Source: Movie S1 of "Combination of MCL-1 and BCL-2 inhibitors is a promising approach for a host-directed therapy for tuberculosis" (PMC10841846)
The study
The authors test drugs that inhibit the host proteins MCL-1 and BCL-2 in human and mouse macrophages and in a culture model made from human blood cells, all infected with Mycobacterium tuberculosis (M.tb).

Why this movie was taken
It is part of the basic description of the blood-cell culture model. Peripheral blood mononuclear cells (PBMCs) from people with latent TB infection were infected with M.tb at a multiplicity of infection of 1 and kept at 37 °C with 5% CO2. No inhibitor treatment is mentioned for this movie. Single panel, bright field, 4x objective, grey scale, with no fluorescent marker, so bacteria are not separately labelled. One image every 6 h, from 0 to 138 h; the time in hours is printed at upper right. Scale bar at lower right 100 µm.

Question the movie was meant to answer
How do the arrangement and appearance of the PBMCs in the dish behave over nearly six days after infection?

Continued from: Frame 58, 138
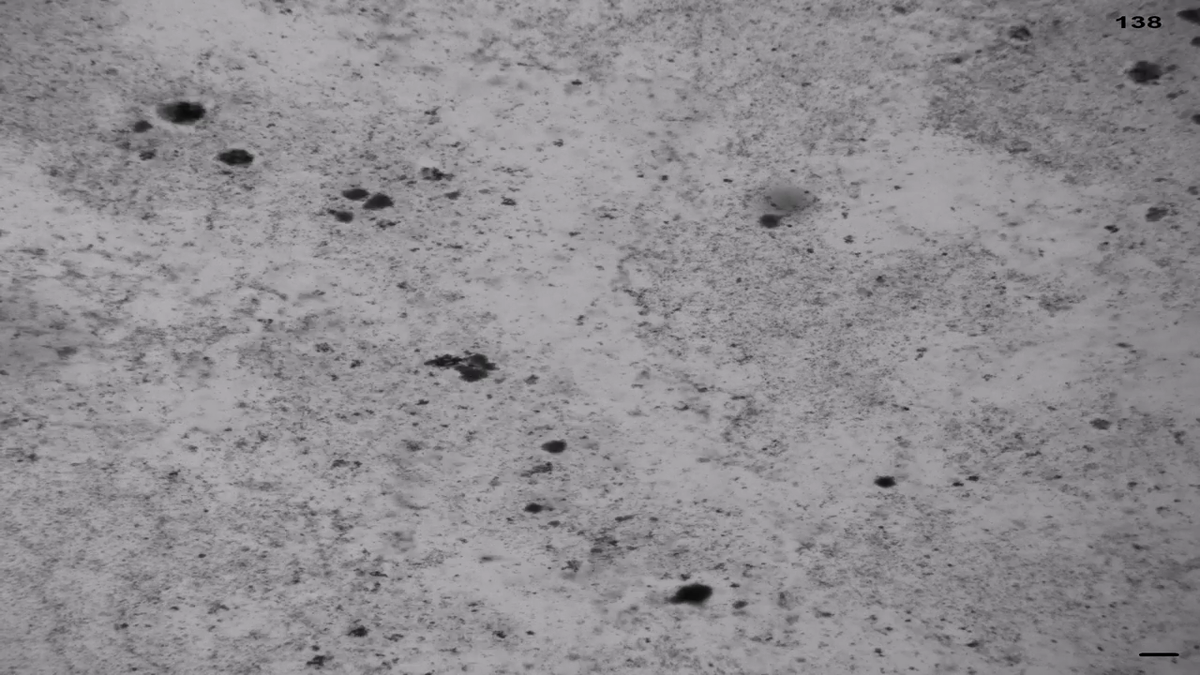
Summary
PBMCs combine motile lymphocytes with monocytes that can adhere and become macrophages; crawling brings cells together, and integrins and chemokines probably hold and recruit them. At 0 h the population was a dispersed lawn with loose sheets, which partly broke up by 6 h. Small compact clumps then appeared in the sheet remnants, up to about 40 µm across by 24 h. Many stayed mobile or transient to 66 h, when the lawn had opened into dense and sparse areas.

Clumps wider than about 40 µm kept increasing, from 2 at 24 h to 17 at 66 h and about 30 from 90 h, then levelled off while the largest thickened to about 90–130 µm by 108 h. Two routes are visible. Some clumps grew steadily on a fixed spot. Others moved and met: a lobed composite near the centre assembled between 108 and 120 h and persisted to 138 h, whereas a contact near the lower edge at 84 h had parted by 90 h. Attachment could also fail, since two long-held lower clumps vanished between 84 and 90 h. Many small bodies remained dispersed, so recruitment was partial. Which cells acted, and whether they were alive, cannot be seen.

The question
The movie answers the descriptive question clearly at the level of the population: the cells go from a dispersed, loosely patched lawn (0 h) through small scattered clumps (24 and 66 h) to about 30 larger, denser aggregates within an uneven lawn (from 90 h). Clustering is progressive overall but not steady, because individual clumps disappear, shift or separate, and no final arrangement is reached by 138 h.

The companion movie of uninfected cells supports a link to M.tb. It starts with similar patches, but these spread out by 24 h without leaving clumps. Later it does form scattered small bodies, so it is not strictly a single-cell layer, but at 132 h only one is wider than 40 µm, against 23 here, and the widest is about 45 µm against about 180 µm. This also identifies the present file as the infected one. Elsewhere, PBMCs aggregated with M.tb but not without bacteria (PMC4437284). One dish of each, without bacterial or cell markers, still cannot show that the aggregates are granulomas or which of them contain bacteria.

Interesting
First, some aggregates grow in place. The clump near the lower edge can be followed on the same spot from 24 h, when it was about 20 µm wide, to about 115 µm at 132 h, gaining area in nearly every interval; the passing contact at 84 h was not needed. The one to its upper right appears at 54 h and stops at about 60 µm. Adherent, perhaps infected, macrophages may seed them. I am confident of the growth, but unsure whether it comes from captured cells, division or bacteria. CD14/CD68 and CD3 labelling, fluorescent M.tb and faster imaging would separate these.

Second, the central composite keeps its lobes for about 18 h and at the end shifts as a unit. Its preformed clusters may stick by their surfaces without mixing; confidence is moderate. Clusters grown from differently dyed cells, imaged confocally, would show whether cells exchange.

Third, the lawn keeps a clear gap in the upper right and a dense area beside the centre from 66 to 138 h, although no large aggregate occupies that gap. In the dense area a smooth hazy patch appears by 96–102 h and a compact clump grows beside it from 120 h, so piling up or lifting of the layer is possible. The uninfected dish also bares an area late on, so clearing need not depend on infection. Local adhesion, death or detachment may matter more than recruitment; confidence in the cause is low. Viability dyes, nuclear tracking and focal stacks would separate these.

